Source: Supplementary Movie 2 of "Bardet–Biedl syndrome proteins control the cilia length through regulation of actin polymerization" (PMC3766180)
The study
The authors work on Bardet–Biedl syndrome (BBS), a human ciliopathy. They compare primary kidney medullary cells from wild-type mice and from mice lacking Bbs4 or Bbs6, and ask whether BBS proteins have a role in cell behaviour and the cytoskeleton.

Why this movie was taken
It is one of three movies (1–3) of live, non-confluent primary kidney cells. The deposited caption does not give the genotype; the set probably covers wild type, Bbs4 null and Bbs6 null, but which one this file shows is unsure. It is a single greyscale transmitted-light view that looks like phase contrast, with no fluorescent marker. Cells were plated for 12 h in six-well plates before filming; the methods give one frame every 10 min and a ×63 objective. No clock, scale bar or label is visible in the two frames checked, so total duration and scale are not known.

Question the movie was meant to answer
How do these cells behave over time on the dish, in shape, protrusions, attachment, movement and division?

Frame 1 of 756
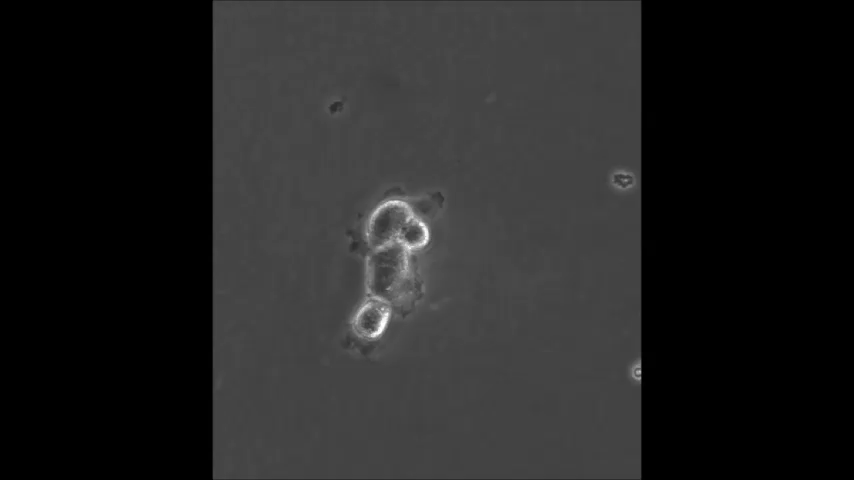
A small island of about four mouse kidney medullary cells is partway through settling on the dish, attached but barely spread. In the kidney such cells line tubules, tied to neighbours by cadherin junctions and to basement membrane by integrins, and most carry a primary cilium, too fine to resolve here. On plastic, epithelial cells generally spread by pushing out thin lamellipodia through branched actin assembly, anchoring them with focal adhesions, while myosin II tension pulls back. BBS4 belongs to the BBSome, which carries cargo to and from cilia, and BBS6 is a chaperonin-like protein that helps the BBSome assemble. The experiment asks whether their loss also alters actin-driven shape, adhesion, movement and division; this file's genotype is unknown.

The cell bodies are still thick, giving strong phase halos, and they press together in a short chain, probably held by cell–cell contacts or left over from a tubule fragment. Flat, ragged skirts already reach from the island's free edges, widest beside the middle cell, so some lamellae have probably gripped the substrate. The compact cells at both ends look least spread; they could be late attachers, dividing or unhealthy, and one frame cannot separate these. Open dish surrounds the island, leaving room to spread or migrate.

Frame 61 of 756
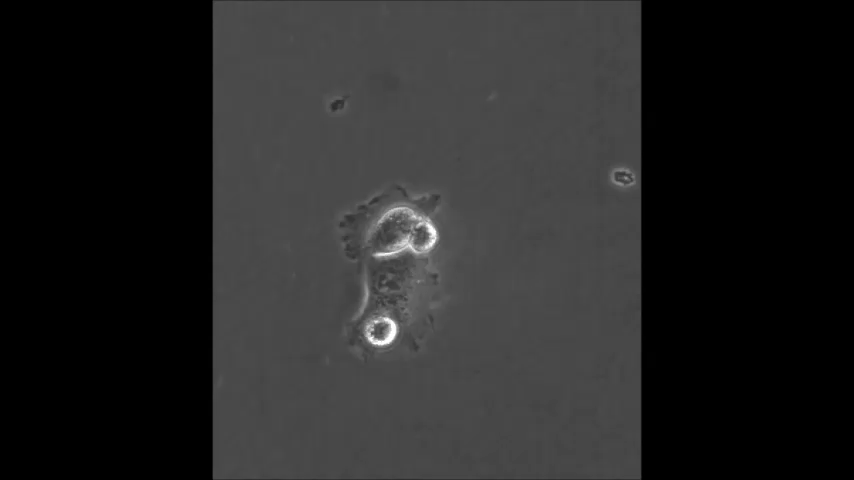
The middle cell is spreading fastest, turning from a thick body into a thin sheet. Its halo fades, granular contents become visible, and its lamella advances into open dish on one flank and toward the round end cell. Branched actin probably drives this advance, with new integrin adhesions holding it. The opposite flank draws into a smooth, concave bright edge, which suggests actomyosin tension between anchored corners, so the cell is spreading asymmetrically. Its upper neighbour stays domed but widens its ragged skirt, mostly in the later part. Their shared boundary persists, consistent with a maintained junction, though unlabelled cells cannot prove it.

The two compact cells do not flatten. The lower one becomes smaller, rounder and brighter, as if losing grip or resting on the spreading sheet. Mitotic rounding is possible, but no division appears. Separately, a small cell with a rounded knob at each end enters, curves past and leaves, shifting by about its own length from one exposure to the next and turning abruptly. It shows no lamella, so it may be floating or only loosely attached and carried by the medium; crawling is possible but unsupported, since stationary debris only shows that the debris is stuck. The island itself spreads with little net migration.

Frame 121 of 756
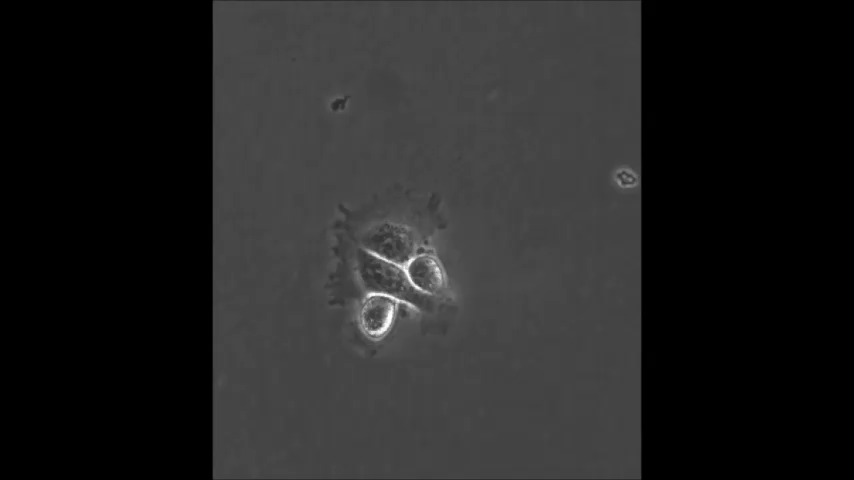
The island is packing into a tighter four-cell cluster, its cells rearranging while staying in contact. The compact cell beside the upper cell slides down into the angle with the middle cell, wedges into a triangle, then rounds back to an oval, so its spreading is only partly stable. Bright boundaries now meet at a three-way corner, consistent with cadherin adhesion and cortical tension drawing the cells together, though phase halos also brighten any step in height.

The upper cell finally flattens, its dome fading as its lamella widens. The middle cell redirects its spreading: its once concave, tense flank gives way late to a broad ragged lamella, and its body narrows obliquely between its neighbours. Local Rac-driven actin assembly probably overcame contractility there. The lower cell enlarges and dims, which weakens my earlier suggestion of detachment; a thin process briefly extends near it, then disappears. No cell divides, and the island moves little overall.

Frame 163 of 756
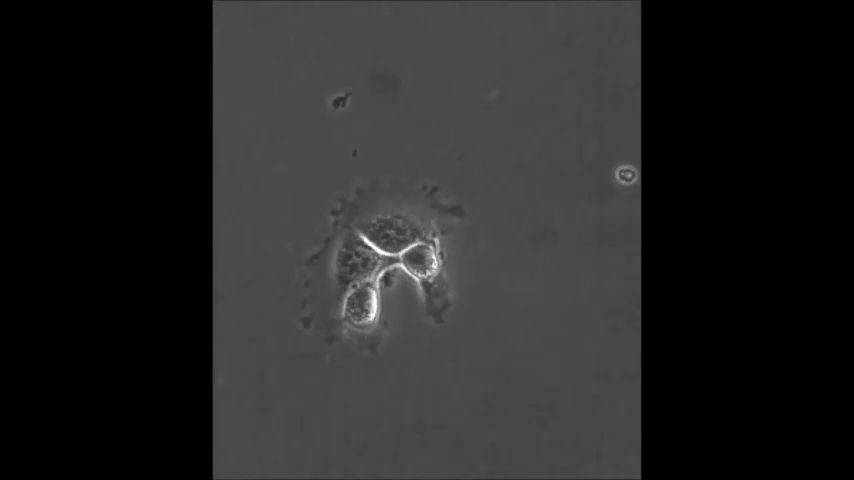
The middle cell is reversing its polarity, giving up its reach between the two compact cells and committing to the opposite flank. Its lamella past the oval cell first narrows to a tail, while its body shifts toward the outer edge and a wide, ragged sheet advances there. The cell is probably concentrating Rac-driven protrusion at this front as myosin II contracts the rear.

The vacated side then becomes a smooth, bright arch linking the lower and oval cells. This late change suggests a tensed actomyosin edge strung between anchored ends, and the contacts around it seem to carry the load: the upper–middle boundary bends but does not part. The lower cell widens briefly, then lengthens along the arch, probably pulled by its neighbours. A ragged foot broadens beneath the oval cell, though it could be the oval cell's own lamella or the middle cell's remnant.

The upper cell's lamella keeps ruffling and edging outward. Both compact bodies stay thick, and no cell divides or leaves.

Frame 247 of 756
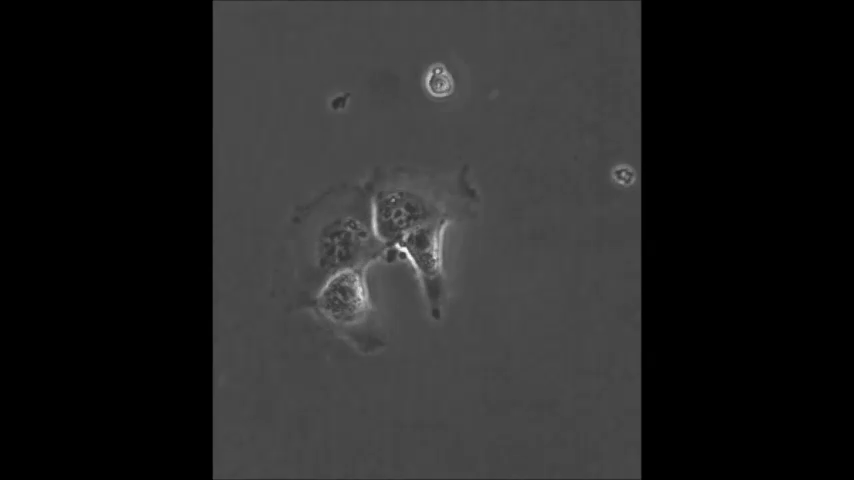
The oval cell finally spreads, and it does so abruptly. It stays domed at first, then within a short stretch its bright rim collapses and its body pours down into the ragged foot, becoming a flat wedge with visible granules. This makes it likely that the foot was the oval cell's own lamella, whose adhesions held until cortical tension eased enough for the body to follow. The foot then narrows to a tapered process with a dark tip, flanked by straight, bright edges, suggesting that contractility is again shaping the cell between fixed anchors.

The upper–middle boundary swings from oblique to nearly radial as the two flattened bodies move outward, yet it does not part, so the contact probably remodels under pull. The middle cell stays linked to the central junction by a thin bridge, and the arch persists. The lower cell broadens and its halo softens late, but it remains the thickest. A rounded cell bearing a small bleb or bud appears nearby only at the end; it probably drifted in, since no island cell divides.

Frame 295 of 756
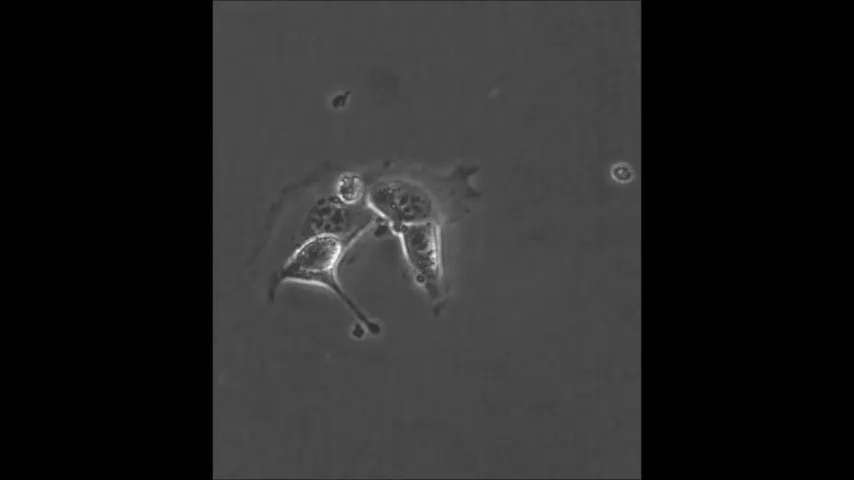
The lower cell abruptly changes from a thick dome with a spreading foot into a taut, three-armed shape. Its foot first narrows toward a point; then, late in the interval, the body shifts toward the middle cell, leaving a thin stalk to a dark distal tip, a short tail on the outer side and a strand to the central junction. The smooth concave edges between these arms suggest myosin II contraction pulling in membrane between surviving adhesions, so the stalk is probably a retraction of the old lamella rather than new outgrowth.

The oval cell's flattening proves reversible: it shortens and regains a bright rim, then lengthens again. The upper–middle boundary tilts back to oblique without parting, while the upper cell's outer lamella breaks into ragged points.

The rounded cell drifts in, lodges over the middle cell's lamella and stays lumpy and unspread. It may be weakly attached or dying, and does not come from an island division.

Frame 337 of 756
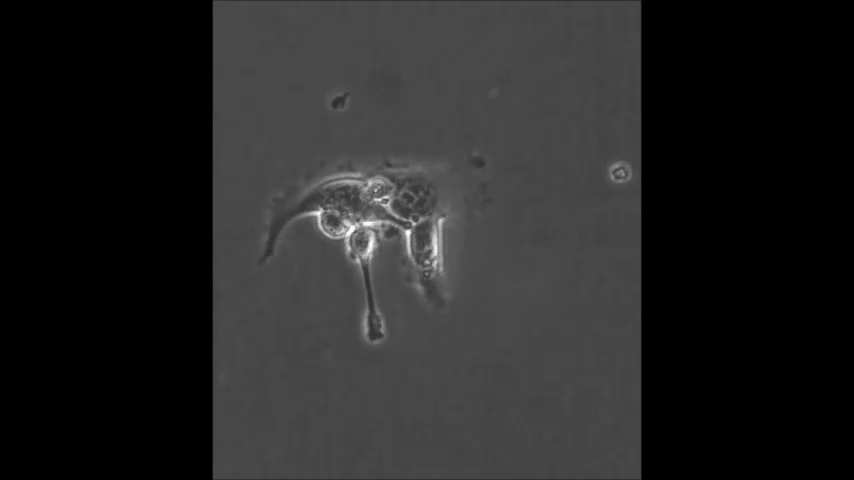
The lower cell has probably divided, the first likely division in the island. It draws in its arms and rounds into a bright dome while the stalk thins to a thread with its tip still anchored. By the next exposure, about 10 min later, two bodies lie where one was: a lumpy one carrying small blebs against the middle cell, and an angular one that takes over the stalk. Both then round up and separate. The sequence fits mitotic rounding followed by cytokinesis, with blebbing as cortical pressure rises. Against it, the cell is fully rounded in only one exposure, which is brief for mitosis, and no chromosomes or clear furrow are visible, so lobing of a contracting cell remains possible. The stalk thickens again, which supports my view that it was a retraction remnant; daughters in other adherent cells often respread along such tethers.

Late on, the middle cell's broad lamella collapses into a smooth arch with one long outer tail, and the upper cell's lamella also withdraws, leaving fragments on the dish. Myosin-driven tension probably exceeded adhesion there. Both stay linked at the central junction, while the drifted-in round cell is drawn inward with the middle cell.

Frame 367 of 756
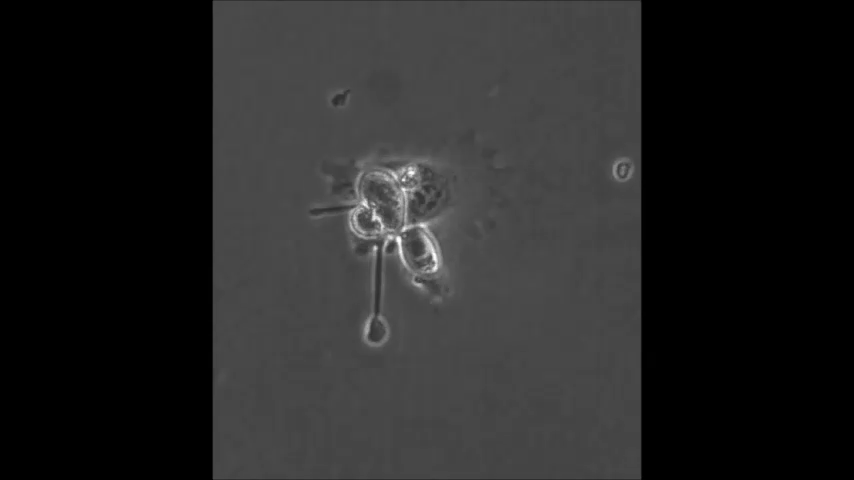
The island is contracting collectively: the middle cell lets go of most of the dish and rounds into a thick dome. Most of this happens early, as its arch collapses and its bridge toward the oval cell is drawn in. Its outer tail thins to a straight strand that swings and shortens, leaving residue on the dish. This suggests myosin II tension outpacing adhesion, with a few anchors holding the tail. Mitotic rounding could look similar, but no division follows.

The oval cell also rounds, its long straight edge giving way to a closed bright rim, while the upper cell alone stays flat. Their contacts meet at one tight junction, so cohesion outlasts attachment to the dish.

The stalk-bearing body loses its bright rim and becomes a thin, dark patch at the stalk's base, partly under the domes, while a spindle-shaped swelling appears in the shaft and then smooths out. The body may have flattened beneath its neighbours, with some cytoplasm moving along the stalk. The other product stays beside the middle cell as a round body with a strong outer rim. This neither confirms nor rules out the division, because a flat daughter under a dome would be hard to see.

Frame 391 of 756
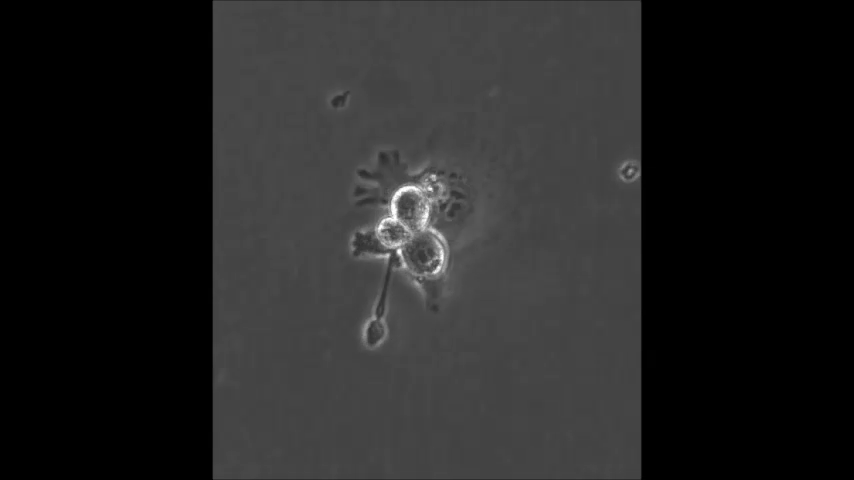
The island's cell bodies pull together while their thin edges keep hold of the dish. The middle cell rounds into a smaller, brighter dome as its outer tail shortens to a stub and disappears early on. The domed cells shift toward the flat upper cell, probably because myosin II tension is no longer balanced by that tail. The oval cell also rounds and presses more closely against them. The drifted-in cell stays unspread.

A smaller round body beside the middle cell gains a complete boundary. It is probably the lower cell or one of its daughters, so that cell did not simply vanish into the cluster; whether it divided remains unresolved.

A ragged foot broadens beneath this body, while the lamella beyond the middle cell resolves into radial fingers. These may mix renewed actin protrusion with adherent strips left between retracting gaps; their owners are unclear. The stalk swings with the cluster around its anchored tip and develops a small bead, possibly cytoplasm trapped in the thinning tether.

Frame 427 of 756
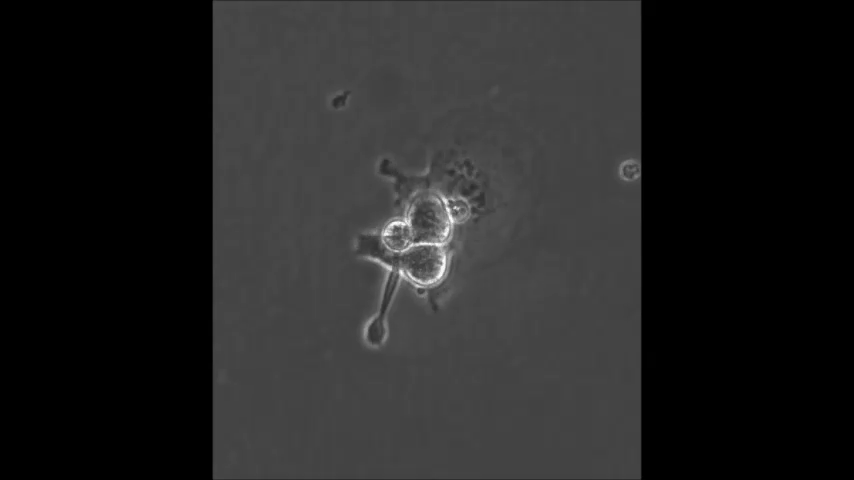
The two large domed cells, probably the middle and oval cells, are compacting against each other. Their pinched contact widens early into a broad, nearly straight boundary that then persists, consistent with cadherin adhesion growing while cortical tension falls along the interface. The smaller round body stays spherical in the angle between them, so it probably adheres less or is stiffer. No cell divides.

At the outer edge, most of the fingers withdraw, leaving one blunt arm beside a smooth, concave edge. This favours retraction between a few surviving adhesions over the renewed protrusion I considered earlier.

Late on, the rim of the dome nearest the stalk opens toward a thin patch at the stalk's base, which joins the stalk and the ragged foot. The patch could be a taper of this dome, or a separate flat cell partly beneath it, such as the stalk-bearing body seen earlier; the images so far cannot settle which. The stalk thickens and its bead disappears, probably because cytoplasm redistributes along it. The drifted-in cell moves around the neighbouring dome, still round and unspread.

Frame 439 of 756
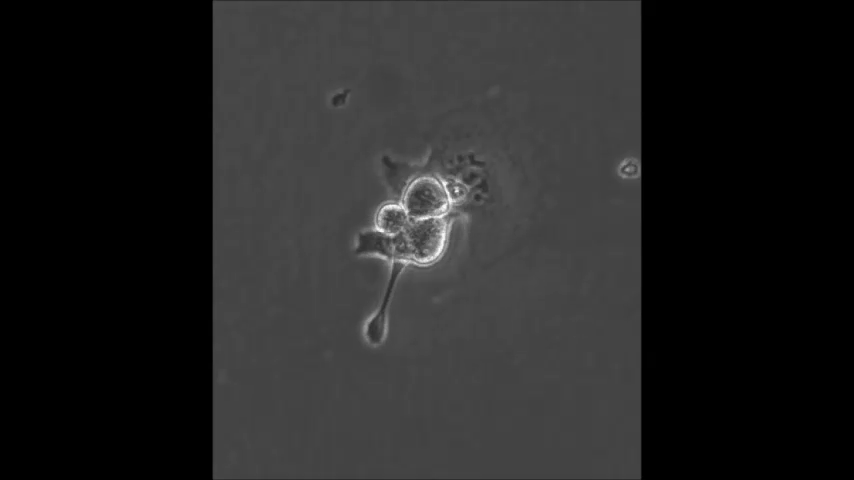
The cluster shifts as a unit away from the stalk's anchored tip, toward the outer arm, within about 20 min. Both large domes and the small round body move together, mostly early on. Their shared boundary tilts but holds, so cell–cell adhesion again transmits the pull.

The shift exposes a small granular body between the foot, the stalk and the nearest dome. A bright seam partly separates it from the dome midway through, and another line later sets it off from the foot. It is therefore probably a flat cell emerging from beneath the dome, rather than the dome itself spreading, and it may be the stalk-bearing body from the earlier likely division. The foot's far end stays fixed, so its adhesions hold while the cluster moves. The small round body moves off the foot and stays round. The stalk thins without letting go, probably from tension or cytoplasm draining back.

The outer arm widens briefly into a ragged sheet, then pales behind a smooth concave edge. This suggests a burst of actin protrusion that failed to hold, so fresh protrusion still occurs alongside the retraction I favoured earlier. No cell divides.

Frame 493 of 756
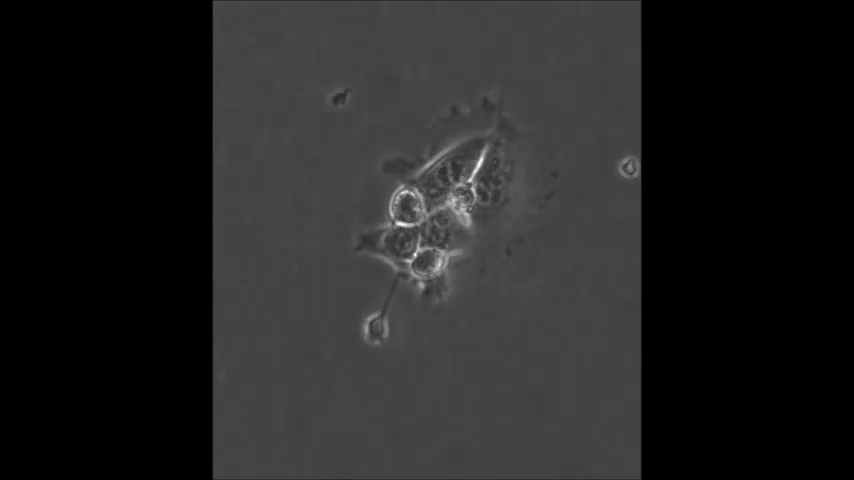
The cluster switches from contraction to re-spreading, so the earlier collapse was reversible. The domes hold at first, then the one beside the flat upper cell flattens rapidly into a long wedge, its granules spreading out and ragged lamella appearing ahead of it. Its border with the upper cell becomes a long, straight bright line, suggesting a junction lengthening as both cells advance. Falling cortical tension and renewed actin-driven protrusion probably act together here.

The dome nearest the stalk has probably divided. First a straight bright boundary marks it off from a small cell at the stalk's base, which flattens early and proves to own the foot. Within the next exposure or two the dome gives way to two bodies, one against the wedge cell and one at the outer edge, with a bright seam and small blebs where they part. This fits cytokinesis, but no chromosomes or furrow are clear, so a hidden cell remains possible. The pair is next held behind a straight, taut edge while a dark bulb pushes out below. Late on, that edge gives way: one body flattens and shows a nucleus-like outline, while the other rounds up over the former bulb.

The small round body stays compact, and the stalk thins to a thread without breaking, its tip rounding up.

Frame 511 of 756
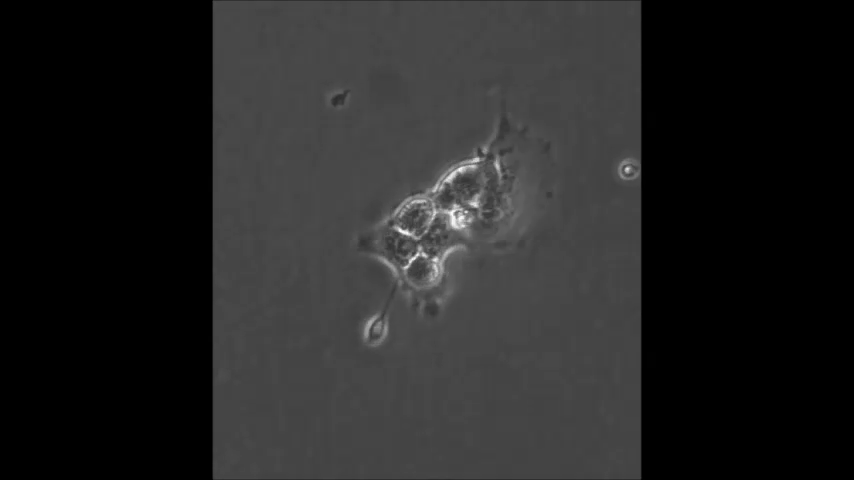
The long wedge cell beside the upper cell reverses its spreading and contracts. Its outer edge first bows gently while its flat side lamella shrinks. Late on, the body shortens sharply behind a thick, bright arch, leaving a thin process toward its former tip. Myosin II tension may have overtaken adhesion again, or the cell may be entering mitosis, when other cells dismantle their adhesions and round up (PMC9106588); contraction alone cannot separate these. Its straight bright border with the upper cell becomes short, curved and displaced, yet no gap opens, suggesting that the junction is remodelling rather than separating.

The two flat cells near the stalk stay spread. Each shows a rounded, nucleus-like outline, which supports two separate cells. The round bodies on either side settle into angular contacts with this pair, probably as adhesion grows along the interfaces. A narrow process with a dark, triangular tip reaches into open dish, then fades, so that protrusion is not sustained. The stalk still holds, and no cell divides.

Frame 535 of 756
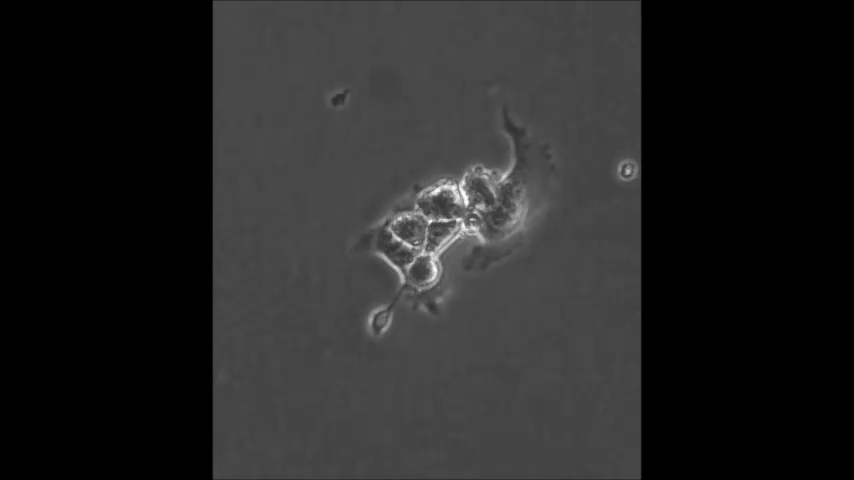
The wedge cell has probably divided, giving the clearest sign of division so far. It rounds into a smooth, bright-rimmed dome beside the upper cell and holds that shape for about 20 min; then, within one exposure, two bodies occupy its place, separated by a straight bright cleft. The one overlapping the upper cell has small blebs along its outer edge. In other cells, the contractile ring raises cortical pressure during cytokinesis and polar blebs relieve it. A dark bar in this body, lying roughly parallel to the cleft, could be condensed chromatin, and its partner also holds a dark mass, but I see no clear anaphase or furrow. The contraction that led into this dome was therefore probably the start of mitotic rounding.

The neighbours keep their contacts around the dome throughout. One flat cell near the stalk narrows to a wedge behind a straight, taut edge, probably under myosin II tension. The upper cell withdraws part of its lamella, leaving a curved arm and residue, and thickens late. The drifted-in body shrinks and sheds small round fragments, consistent with dying. The stalk holds and thickens.

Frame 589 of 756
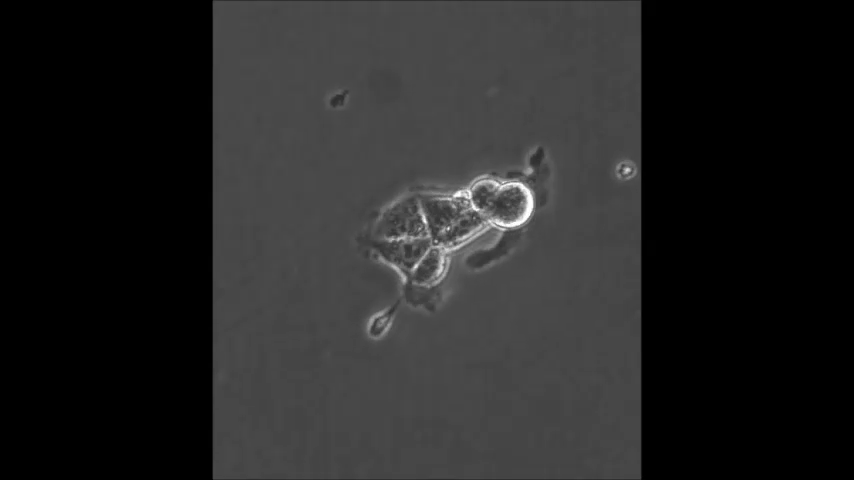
The island splits into two behaviours: the cells near the stalk flatten into a cohesive sheet while the pair at the upper-cell end contracts. After blebbing stops, the body over the upper cell flattens with it. A faint line suggests two cells side by side, consistent with a daughter respreading after division. This pair first elongates along a taut outer arch, then its bright rim returns and it rapidly rounds into two overlapping domes. The cell bodies draw away from dark strips on the dish, which could be residue or thin lamella still attached, so contractility probably outpaced release of its adhesions. Mitotic rounding of one cell remains possible; the two lobes alone do not show a new division.

On the other side, the domes lose their rims late, and straight boundaries meet at a multicellular corner, suggesting that junctional tension is balancing as the cells spread. The boundary between the other probable daughter and the adjacent wedge-shaped cell becomes unclear, perhaps because they overlap. The small round body flattens against its neighbours, weakening my view that it adheres poorly. The stalk persists.

